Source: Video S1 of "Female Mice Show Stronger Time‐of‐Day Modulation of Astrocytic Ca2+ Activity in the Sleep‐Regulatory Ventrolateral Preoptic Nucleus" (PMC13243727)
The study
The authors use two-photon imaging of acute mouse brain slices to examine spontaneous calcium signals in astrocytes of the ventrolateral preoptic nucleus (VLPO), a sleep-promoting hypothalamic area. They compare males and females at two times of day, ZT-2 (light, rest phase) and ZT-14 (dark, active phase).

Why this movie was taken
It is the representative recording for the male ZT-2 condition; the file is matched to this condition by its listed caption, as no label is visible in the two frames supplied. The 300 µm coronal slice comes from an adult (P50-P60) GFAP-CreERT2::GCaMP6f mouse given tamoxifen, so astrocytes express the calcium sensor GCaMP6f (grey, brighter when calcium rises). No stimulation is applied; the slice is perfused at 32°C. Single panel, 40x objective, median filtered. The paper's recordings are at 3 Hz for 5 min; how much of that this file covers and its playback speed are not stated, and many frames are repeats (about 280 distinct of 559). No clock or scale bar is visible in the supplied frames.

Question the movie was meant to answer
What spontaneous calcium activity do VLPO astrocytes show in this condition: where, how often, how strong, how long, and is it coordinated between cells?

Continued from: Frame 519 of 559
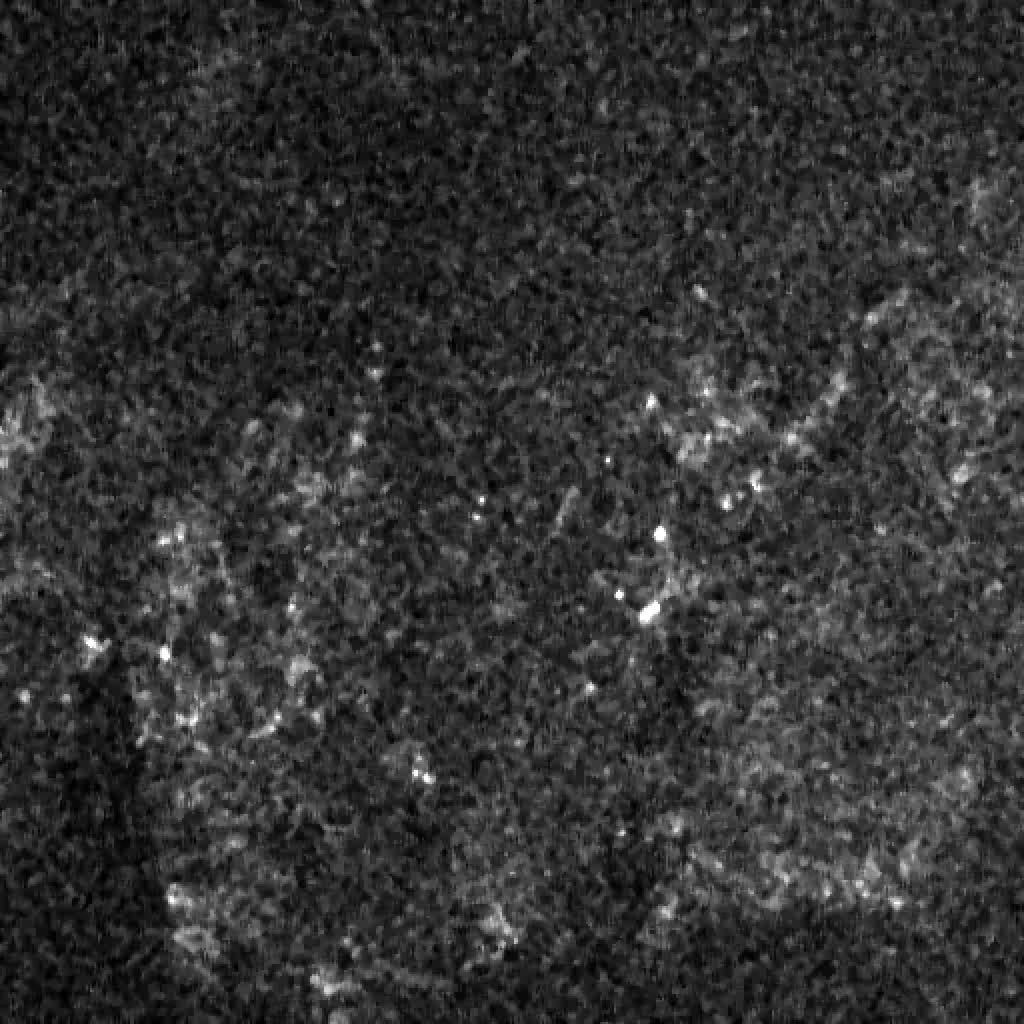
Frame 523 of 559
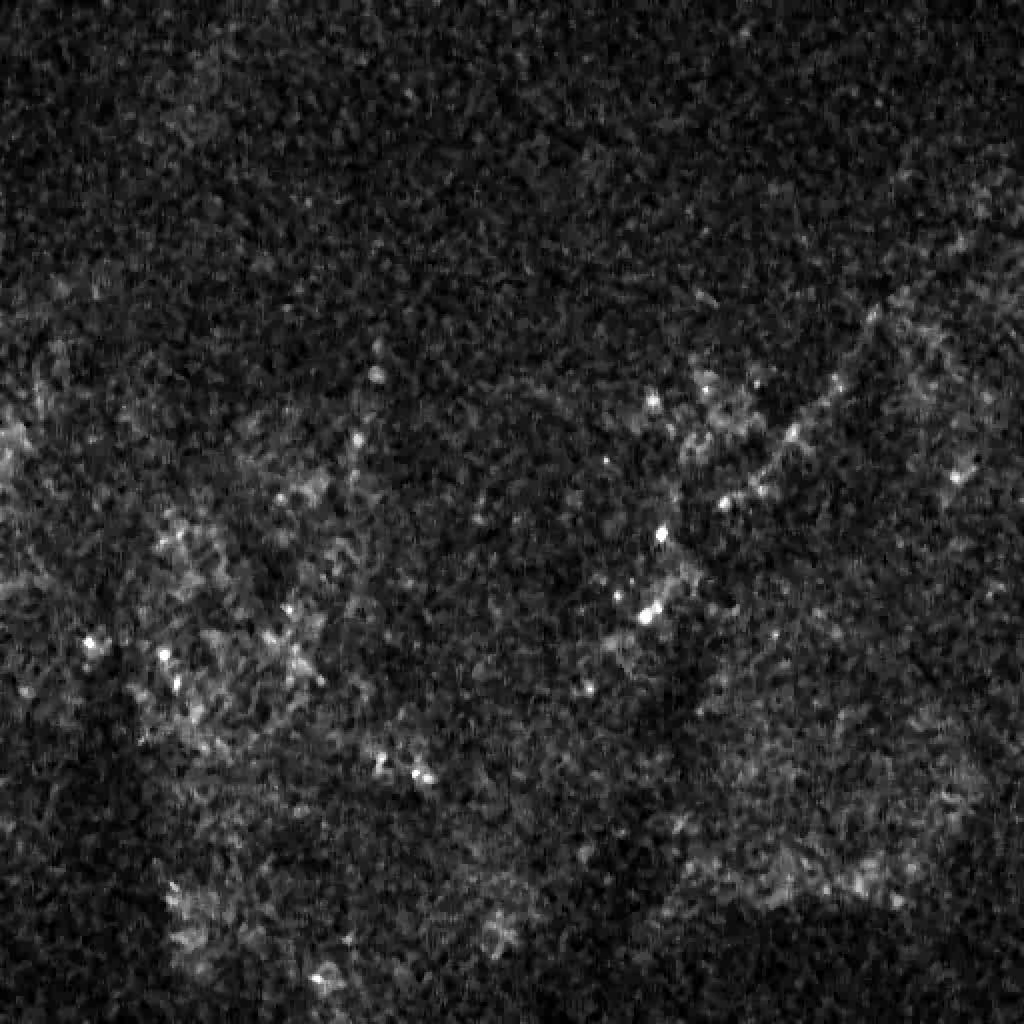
The astrocytes begin two local calcium rises as the haze clears. Beside the steady cluster between the gaps, the process domain that has fired several times before brightens in place and is clearest at the end, while the cluster's own compact points do not rise with it. Its return to a known site makes calcium, by store release or membrane entry, far more likely than a structure drifting into focus.

Nearer the left gap, the triangular compartment is also starting to brighten, with short branches above it lit at the end. Whether these branches help start it or are recruited by it cannot be told yet. The hooked chain has not re-formed as a distinct structure, so it still does not qualify as a calcium event. The beaded process above the right gap shows no clear surge.

The haze fades and both gaps darken again while the compact spots persist, supporting a background change rather than a network calcium wave.

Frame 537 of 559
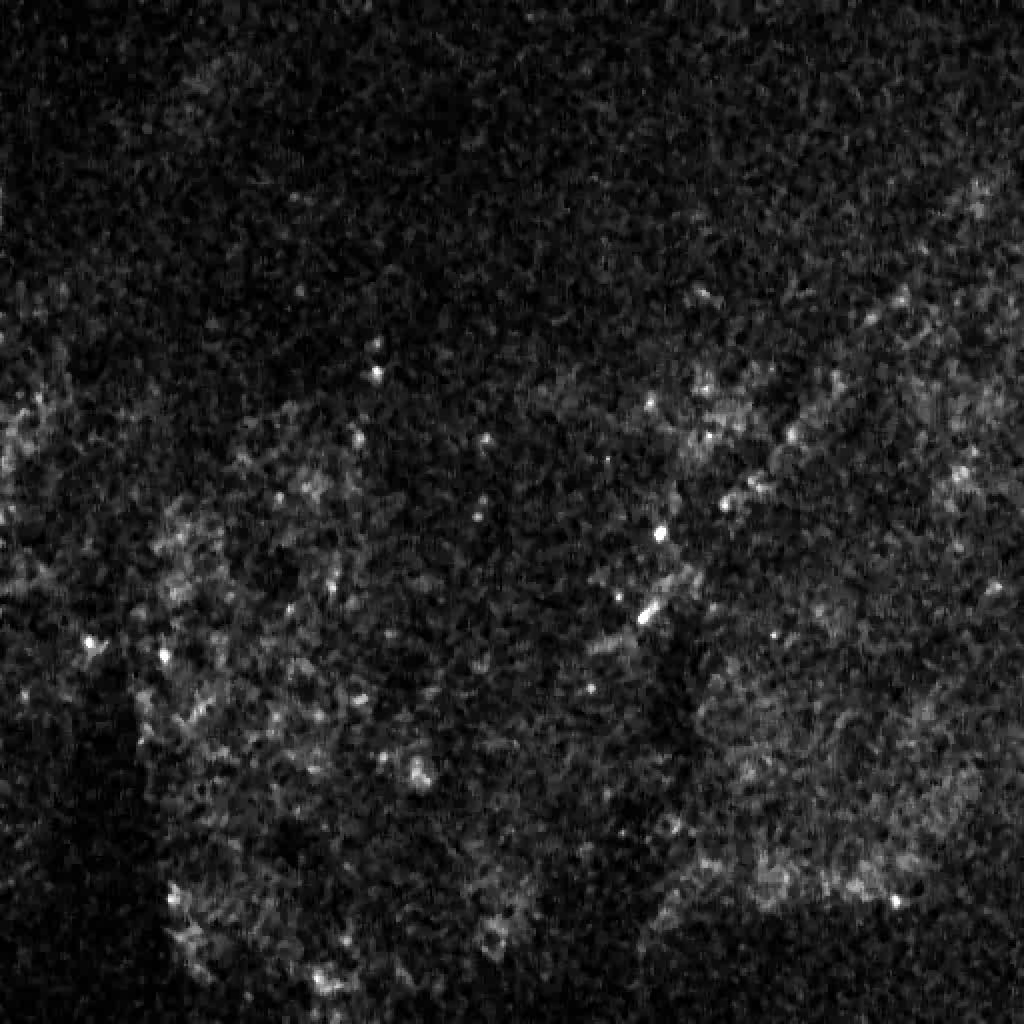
The triangular astrocyte compartment fires a strong transient again, and the domain beside the steady cluster flares in turn. The branched patch that was faintly lit at the last note gives way to a bright triangle, which peaks near frame 527, shrinks to an arch and is close to background by 531. It rises and falls over about four frames each, so it is as brief as its earlier flares; store release followed by prompt pumping would fit, though membrane entry could contribute. The branched patch now looks like early calcium activity rather than focus movement.

A curved process above and away from the gap lights up from about 527 and outlasts the flare, leaving a small spot. A bead below, on the stellate compartment's near arm, brightens at about 530-532 and fades without the stellate body following. This order fits limited outward recruitment, but independent domains remain possible.

The cluster-side domain dips, then reaches its strongest peak so far at about 531, just as the triangle clears, and falls by 534. One such succession does not show coupling. Tissue around the right gap shows no matching surge, so coordination stays local.

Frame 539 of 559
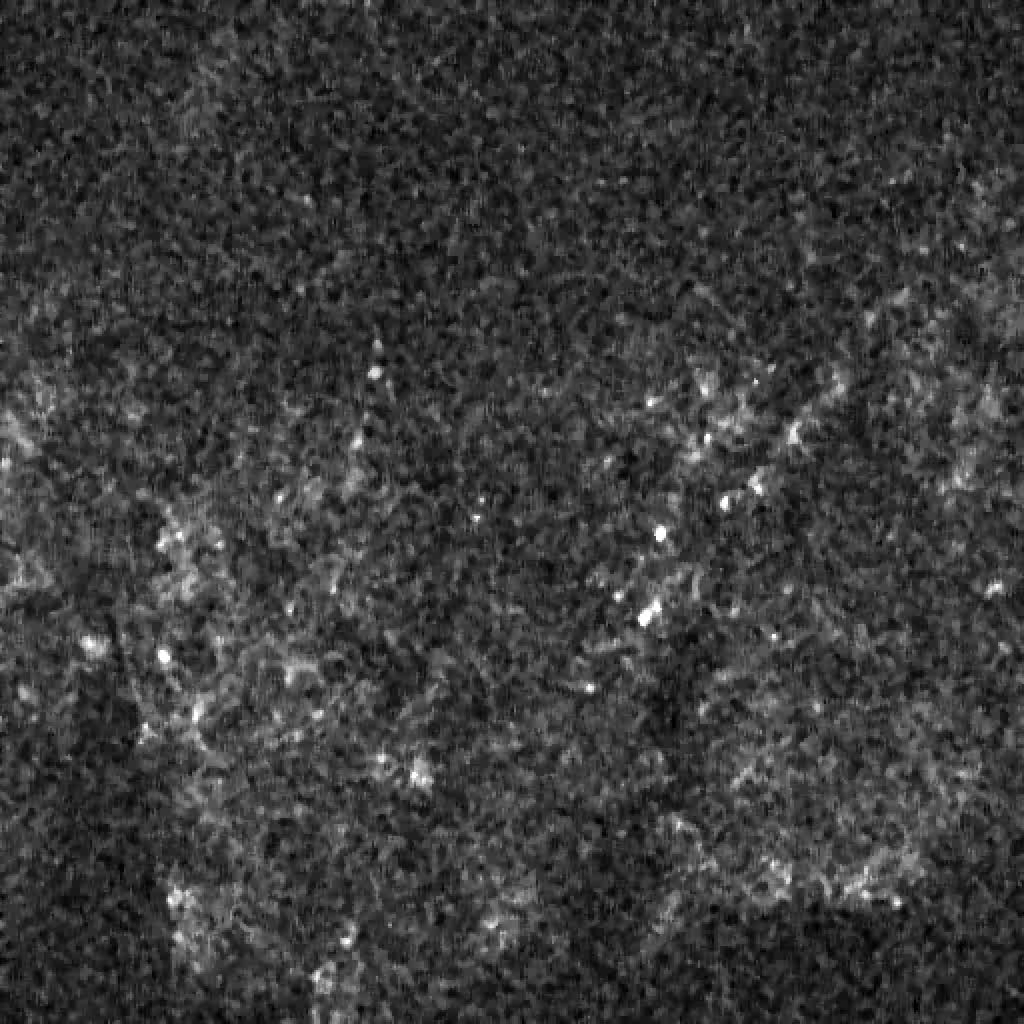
The VLPO astrocytes show no clear new calcium transient here: background haze rises throughout, even in both dark gaps, as it did once before. Added background light or detector offset remains the likeliest cause, because a network wave should brighten cell bodies and branches selectively, yet the compact spots and the steady cluster between the gaps change little.

Beside the left gap, an astrocyte process that began as a diagonal strand becomes weak, then ends as a sharper forked structure with thin arms, one reaching toward the gap's border. Calcium may be rising again in this branch, but the haze adds noise, and three views do not separate a small rise from chance changes in outline. A thin line along the border appears in the same view; it could be a process or endfoot lining a vessel, if the gap is one. The triangular compartment does not flare.

Above the right gap, a fine side branch appears only briefly and the main process breaks into spots, which is too short-lived to count as signalling.

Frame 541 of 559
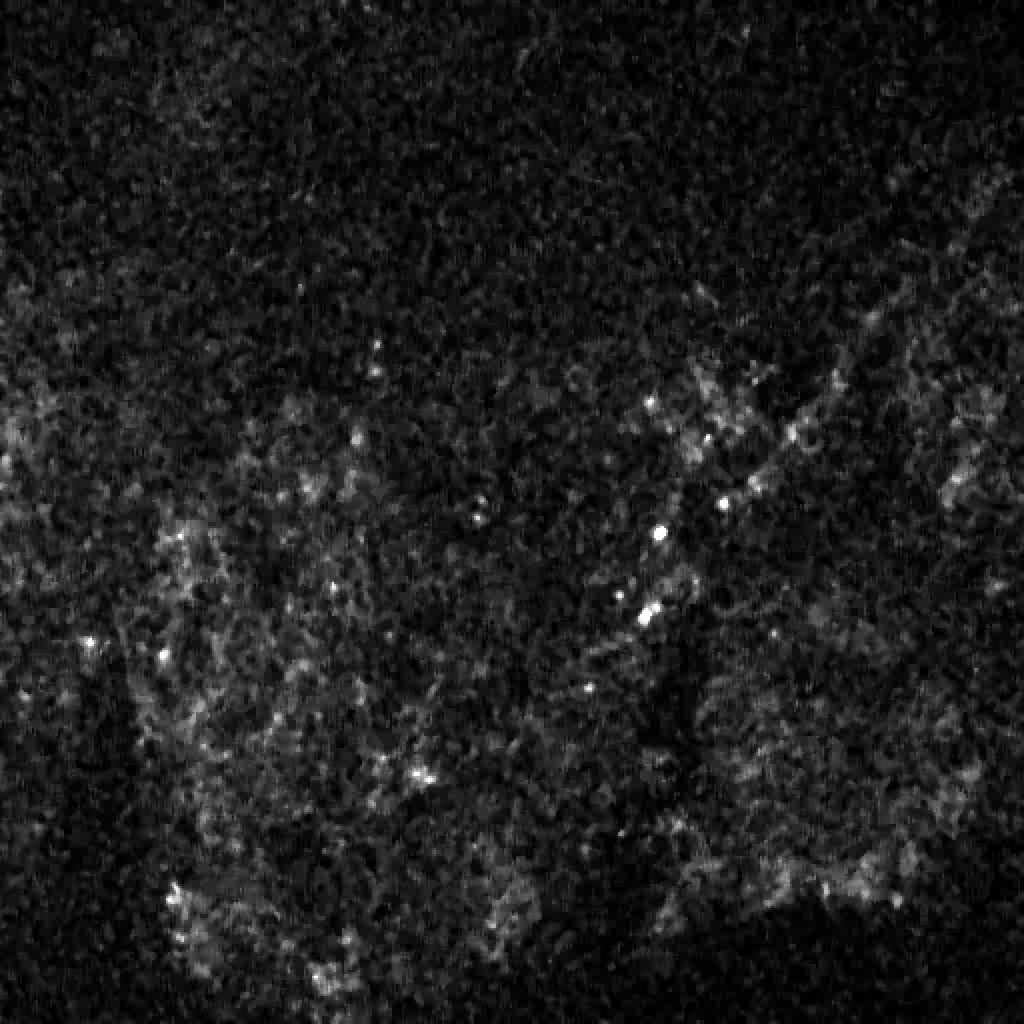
The VLPO astrocytes show no confirmed calcium transient here, and the fading haze is not a network-wide fall in calcium. Both dark gaps darken along with the tissue, while the compact spots at the head of the right gap stay bright, as after the earlier haze. The steady cluster between the gaps also stays lit, fitting steady sensor signal rather than a flare, and the triangular compartment shows only its dim arch.

Beside the left gap, the forked process gives way to short curved strands and then to a faint mesh. Calcium could have cleared from its arms, but neighbouring processes change outline at the same time as the haze falls, so the suspected rise is not supported. The line along the gap's border is still visible at the end, so it is probably a real process or endfoot.

Above the right gap, the beaded process now looks like one long, continuous branch. Without a brightness surge, the lower background explains this better than calcium spreading along it.

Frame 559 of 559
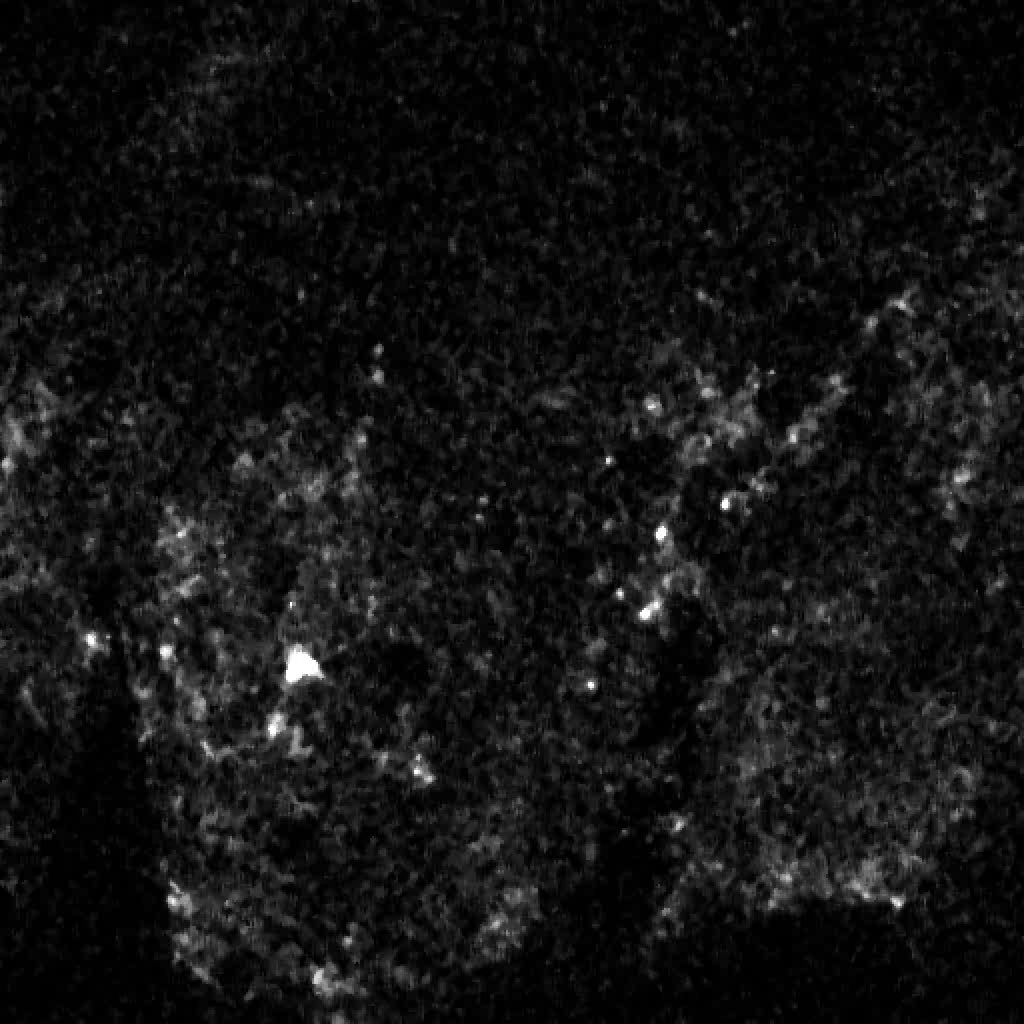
The triangular astrocyte compartment beside the left gap fires two strong calcium transients as the recording ends, after activity builds in fine processes around it. Strands close to the gap brighten first, then processes encircling a soma-sized dark gap, perhaps an unlabelled neuron, rise together at about frames 546-550. As that ring fades, the triangle, just above it, flares to a peak near frame 553 and shrinks to a dim arch. It is the same compartment that has flared repeatedly since early in the recording, probably with stores released and refilled between pulses, although membrane entry could contribute. One scan is then lost to streaks, and the last frame shows the triangle at least as bright as before, so the onset of this flare is hidden.

Branch activity may help bring the compartment to threshold, but the sequence does not prove it. The bead and strand below, on the stellate compartment's near arm and along its curve, were already lit before the streaked scan and the bead and a hooked process are bright at the end. The stellate body itself does not flare, so outward spread is unproven. The movie stops before this flare decays, leaving its duration unknown.

The steady cluster and the spots at the right gap do not surge, so even this late burst stays local, with no network wave.

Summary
VLPO astrocytes signal through local calcium rises, probably by store release, membrane entry or both, which pumps then clear. No clock is visible, so times are frame numbers.

Two compartments beside the left gap dominate. A triangular, soma-sized one first flares at 125, just after a strand below it, then fires every 15 to 23 frames until 258 and less regularly afterwards. A stellate one nearer the gap, with a stout body and tapering arms, flares at 230, 258, 269 and 307, stays raised from about 326 and is silent soon after 408. At 359-365 calcium travels from the stellate body along its arm into the triangle, the clearest spread seen. The triangle pauses between 375 and 441, then fires on to the last frame, mostly alone.

Weaker events occur in fine processes elsewhere. Field-wide haze near 519 and 539 was probably background light or detector offset. Streaks at 391-392, 456-457, 514-515 and 558 are scan failures. Neither shows network activity.

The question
Where: mainly the two compartments and nearby processes, with brief events beside the steady cluster, at the right gap, beyond it and far above. How often: the triangle fires about 19 times; most other sites fire once or a few times. The tiny site far above starts only at about 327, then repeats. How strong: from faint microdomains to flares about four times resting brightness (237), a minimum because bright pixels saturate. How long: triangular flares last about 5 frames at half height, whereas the stellate body stays raised for some 80 frames. The frames do not repeat, so if each is one 3 Hz scan, flares last about 2 s and the early spacing is 5 to 8 s; playback timing is not stated.

Coordination is local and intermittent. The stellate compartment sometimes leads (120-125, 230-237, 326-332, 359-365), once follows (474-481), and each often fires alone; their traces show no consistent correlation. No network wave was seen. Calibrated ΔF/F cannot be given, and one male slice cannot show effects of sex or time of day.

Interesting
1. The two compartments can be linked but usually act separately. They could be coupled cells or parts of one cell. Confidence is high for the spread at 359-365, low for its route. Test by dye-filling one compartment and imaging with gap junctions blocked.

2. The triangle fires at fairly even spacing from 125 to 258, as a store release-and-refill cycle would. Confidence is high for the timing, low for cause. Test by blocking store refilling, with IP3R2-knockout mice and in calcium-free solution.

3. Processes around a dark, soma-sized gap rose together shortly before the final flares. In mouse cortex, astrocyte somata respond once over about 23% of the arbor is active (PMC11649242), so branch activity may likewise bring this compartment to threshold, perhaps driven by a neuron in the gap. Confidence is low, since other flares lacked such a prelude. Test with faster volumetric imaging, a neuronal label and tetrodotoxin.

